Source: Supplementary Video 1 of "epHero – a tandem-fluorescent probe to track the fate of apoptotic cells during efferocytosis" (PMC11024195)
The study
The authors build a genetically encoded mCherry-eGFP fusion (epHero), express it in the cytoplasm of target ("bait") cells, make those cells apoptotic with UV, and feed them to phagocytes to study the uptake and acidification of dead cells.

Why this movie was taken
It is the live-microscopy part of the tests of whether the probe can follow efferocytosis over time. Unlabelled HMC3 human microglial cells were co-cultured with UV-treated epHero THP1 bait (human monocytic line) at 5 bait cells per phagocyte; the bait preparation is a mixture of viable, early apoptotic and necrotic cells. Only the bait carries the probe. mCherry (red) is designed to stay fluorescent at low pH; eGFP (green, pKa about 6) dims in acid. Red plus green together look yellow. Single panel, fluorescence over a grey transmitted-light image. Confocal z-stacks (4–5 sections, about 3 µm range) were taken every 10 min for 2 h, which fits the 13 frames; how the stacks were displayed is not stated. No clock is printed. A scale bar is drawn, but its length is not given.

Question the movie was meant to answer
What happens to the bait material and to its red and green signals over time in the presence of microglia?

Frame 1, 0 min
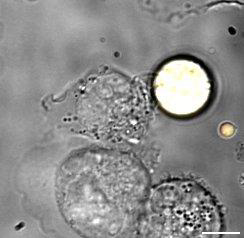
Efferocytosis is the clearance of dying cells: a phagocyte recognises "eat-me" signals such as exposed phosphatidylserine, wraps actin-driven membrane around the corpse, seals it in a phagosome, and then acidifies and digests it through proton pumping and lysosome fusion. Here the HMC3 microglia are the unlabelled eaters and the UV-treated THP1 cells are the meal, carrying epHero in their cytoplasm. While the bait stays near neutral, mCherry and eGFP should shine together; once it sits in an acidic phagosome, eGFP should dim and leave mCherry.

At the start, one bait cell lies against a microglial cell but appears to be outside it. The bait is a smooth, unblebbed sphere with a dark, refractile border. That suits a viable THP1 cell, which is round because it grows in suspension, as well as an early apoptotic one, so its death stage is unknown. Both fluorophores are strong throughout it, so its cytoplasm is probably not acidified and its membrane still retains the probe; the signal is saturated, so modest early losses could be hidden. The microglial cell's granular, vesicle-rich side faces the bait, while a thin ruffled lamella spreads from the opposite side. A small labelled body, about a quarter of the bait cell's width, lies free nearby. It is probably an apoptotic fragment and carries proportionally more mCherry. The two large cells below carry no visible probe.

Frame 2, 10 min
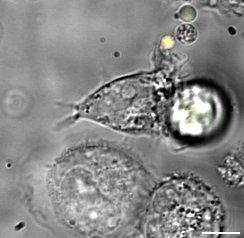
The microglial cell has polarised toward the bait. Its far-side lamella, which I described as spreading, has drawn in to a narrow tail with trailing fibres, while granular, vesicle-rich cytoplasm packs against the bait cell. This fits actin-driven protrusion at the front and myosin contraction at the rear, though neither is labelled. The bait cell has shifted but stays attached, with thin processes at its edges; no membrane clearly encloses its far side, so it is probably still outside.

Both fluorophores fall steeply in the bait cell, leaving a weak, patchy signal toward its centre without the mCherry-dominant shift expected from acidification; much of its remaining brightness is transmitted light. Probe leaking through a failing membrane would dim both, but the cell's blurred, widened border shows that it now sits at a different height from the focal plane, so a focus change is at least as likely.

A second ruffled protrusion reaches a small body carrying both fluorophores, probably the earlier free fragment, since its size and eGFP-to-mCherry balance are similar. Beside it lie a granular body with little probe and one with relatively more eGFP, showing that debris probe content varies even before any evident uptake.

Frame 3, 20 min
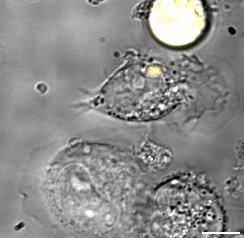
The microglial cell has probably eaten its first piece of bait: the small body its ruffles were touching at 10 min now lies well inside the cell margin, among vesicles and pressed into an oval. Uptake within ten minutes is plausible: macrophages in Drosophila embryos recruit to and take up apoptotic corpses in about 5 to 7 min (PMC7612538), and so small a target needs little membrane. Sealing is not visible, and a fragment resting on top of the cell could look similar. Both fluorophores persist with no tilt toward mCherry, so any phagosome has not strongly acidified, as expected before much proton pumping and lysosome fusion.

The large bait cell no longer sits at the front, where the microglia now spreads a broad, ruffled lamella. A similar, brightly double-labelled sphere lies just beyond. If it is the same cell, the contact was released without uptake, and its renewed even signal argues against probe leakage and favours a focus effect; it could also be another bait cell.

A probe-free granular body has arrived in the gap between the microglia and its lower neighbours, clearly separate from the microglial margin except perhaps for a faint strand. It may be debris or a piece of another cell's process.

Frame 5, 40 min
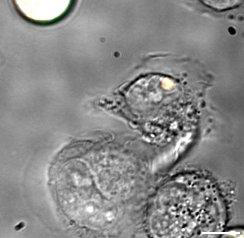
The microglial cell keeps its small meal, but has not yet clearly acidified it. As the cell first flattens and then thickens and shifts toward its neighbours, the fragment travels with it and ends wedged between the nucleus and the edge of the thick cell body, with the thin lamella spreading beyond. This strengthens the case for uptake over a fragment loosely resting on top, though firm surface attachment is still possible. Both fluorophores remain strong 20 to 30 minutes after apparent entry, so the compartment probably stays above or near eGFP's pKa of 6. In Drosophila macrophages a corpse reaches maximal acidification in about 25 min (PMC7612538); here proton pumping may be slower, sealing may be incomplete, or the saturated signal may mask a modest drop.

The large bait sphere moves off uneaten, so if it is the cell touched earlier, contact alone did not commit the microglia to engulfment. A smaller, eGFP-dominant body appears beyond the lamella at 30 min and is gone by 40 min, with no sign of capture. The probe-free granular body that lay in the gap at 20 min is no longer separate: a granular lobe adjoins the microglial underside at 30 min and is hard to tell from the cell's own cytoplasm at 40 min. The microglia may have drawn debris in, or put out a lobe of its own vesicles as the body left. A thick process reaches toward the lower cells.

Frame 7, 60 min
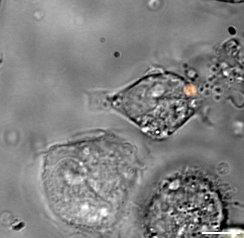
The microglial cell now appears to be acidifying its meal, 40 to 50 minutes after apparent entry. The fragment's eGFP slips relative to mCherry by 50 min, but only to about the balance seen in the free fragment at the start; by 60 min the ratio is clearly lower, near two thirds of that starting value, while mCherry persists. This is the pattern expected as proton pumps bring a phagosome toward or below eGFP's pKa, perhaps helped by lysosome fusion. A bait cell beside the lower neighbour, of which only an edge is in view, still shows both fluorophores at 60 min, which argues against general eGFP bleaching, although its near-saturated signal could hide some loss. The shift strengthens the case for a sealed compartment. The fragment stays near the cell margin while its distance from the nucleus grows. Its signal also becomes slightly uneven, possibly early breakdown or a focus change.

Meanwhile the cell withdraws its thick process, leaving fine strands at 50 min, and contracts into a compact diamond, so eating does not stop its shape changes. The granular lobe on its underside is now continuous with its vesicle-rich cytoplasm; whether that includes the separate body seen at 20 min cannot be decided without a label. A vesicle-filled, probe-free cell or process arrives beside the fragment; its role is unclear.

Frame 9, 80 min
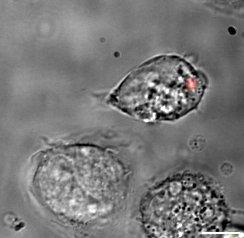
The microglial cell has now strongly acidified its meal. The fragment's eGFP drops sharply by 70 min and is almost gone by 80 min, while mCherry remains, so the compartment has probably fallen clearly below pH 6 about an hour after apparent entry. Proton pumping and lysosome fusion would produce this, though proteases may also be destroying some eGFP. The bait by the lower neighbour still carries both fluorophores, again arguing against general bleaching. With cytoplasm and small vesicles now surrounding the fragment, a sealed phagosome is the best reading. Its outline turns from round to oval and ragged by 80 min, perhaps from early digestion, squeezing by the contracting cell, or focus.

By 70 min the cell spreads broadly around the fragment, then pulls back into a thick teardrop. The vesicle-filled "cell or process" I noted at 60 min merges with this spread cytoplasm and disappears on contraction, so it was probably the cell's own extension.

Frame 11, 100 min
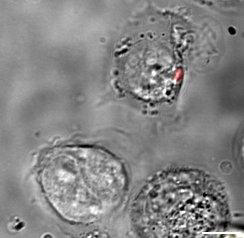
The microglial cell holds its meal in an acidic compartment while resuming vigorous movement. The fragment keeps clear mCherry with no visible return of eGFP at 90 or 100 min, so the low pH appears sustained. Continued proton pumping would do this, although eGFP destroyed by proteases would also stay dark. The visible edge of the lower bait cell still carries both fluorophores.

The fragment's total mCherry dips by about two fifths at 90 min, together with its visible area, then mostly returns by 100 min. Digestion would not reverse, so the dip is more likely focus or squeezing, and with no mCherry spreading into other vesicles, bulk digestion is not evident. The fragment looks compact again, then elongates along the cell margin, which weakens my suggestion at 80 min that its ragged outline was early digestion.

By 90 min the teardrop has flattened into a broad, ruffled lamella, probably by actin-driven protrusion, with small vesicles or droplets ringing the thicker cell body. By 100 min that sheet has partly withdrawn, and folds and a thin, rounded sheet extend beside the fragment's side. No labelled bait lies there, so this is probably exploration or migration rather than a second capture.

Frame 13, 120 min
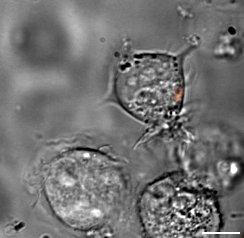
The microglial cell ends the movie still holding its meal, whose compartment may now be changing. At 110 min the fragment stays compact and mCherry-dominant, but by 120 min eGFP itself reappears, to about a quarter of the mCherry signal and close to the balance at 70 min, while mCherry is slightly weaker and patchier. Loss of mCherry to proteases cannot by itself make eGFP rise, and a focus change alone should dim both. A partial pH rise that lets surviving eGFP shine again, or cellular autofluorescence overlapping the fragment, fits better. One frame cannot decide, so the sustained loss of eGFP is secure only to 110 min. The lower bait cell has also largely left view, removing the comparison.

A large, vacuolated, out-of-focus cell without visible probe appears against the microglial underside at 110 min. The microglia packs granular cytoplasm and ruffles toward it, yet by 120 min the visitor has shifted away, apparently uneaten. It could be another phagocyte or a dying cell that lost probe. The microglia then contracts, leaving a knob-tipped process opposite and spiky folds on the contact side, probably retraction fibres and ruffles.

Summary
Efferocytosis clears dying cells: a phagocyte recognises the corpse, wraps it in actin-driven membrane, seals it in a phagosome, then acidifies and digests it. epHero reports the acid step, because eGFP dims while mCherry persists.

At 0-10 min an HMC3 microglial cell contacts a large, double-labelled bait cell and polarises toward it, but no enclosure is seen. A similar sphere, possibly the same one, lies just beyond the cell at 20 min and later moves away uneaten. The microglia instead appears to take in a small bait fragment between 10 and 20 min. That fragment keeps both fluorophores to 40 min, slips slightly in eGFP at 50 min, has clearly lost eGFP relative to mCherry at 60 min, and is almost only mCherry at 80 min, as expected if proton pumps and lysosome fusion acidify its phagosome. It remains mCherry-dominant to 110 min. At 120 min some eGFP reappears and mCherry is slightly weaker. The microglia spreads, contracts and ruffles throughout.

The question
The movie answers partly. With microglia present, a bait fragment is apparently engulfed and its probe shifts from double-labelled (20 to 40 min) through partial eGFP loss (60 min, 40 to 50 min after apparent entry) to nearly mCherry alone (80 min), while the large bait goes uneaten. In the displayed signal, eGFP relative to mCherry starts at about 0.6 to 0.75 and falls to about 0.4 at 60 min, 0.2 at 70 min and 0.05 at 80 min; early saturation makes these approximate. The shift fits phagosomal acidification. The visible edge of a bait cell outside the microglia still carried both fluorophores at 60-100 min, which argues against general bleaching, though its near-saturated signal could hide some loss. Sealing and pH are not measured directly, and proteolysis of eGFP could contribute. Digestion is not seen, and 120 min is ambiguous. This is one fragment in one cell, without a phagocyte-free control here.

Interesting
First, the microglia takes a fragment about a quarter the width of the bait cell it contacted and apparently lets that cell go. Small targets may need less membrane, the large cell may still have been viable and lacked eat-me signals, or the attempt simply failed: in zebrafish, about 40% of microglial phagocytic cups abort (PMC9674339), although no cup is seen here. The contrast is fairly clear, the cause uncertain. Test: annexin V and a viability dye on bait sorted by size.

Second, the fragment lies between the nucleus and the near cell edge at 40 min, then moves further from the nucleus as eGFP falls from 50 to 70 min. Maturing phagosomes often move inward, but in macrophages small ones move back and forth while large ones go persistently to the nucleus (PMC5719076). Acidification here may not require a perinuclear position, or cell shape changes displaced the fragment. Moderate confidence. Test: label LAMP1 and microtubules, track in 3D, and add bafilomycin.

Third, eGFP partly returns at 120 min. Because eGFP itself rises, mCherry digestion alone cannot explain it; a partial pH rise or overlapping autofluorescence could. Low confidence, one frame. Test: longer quantitative imaging with probe-free bait and an independent pH dye.

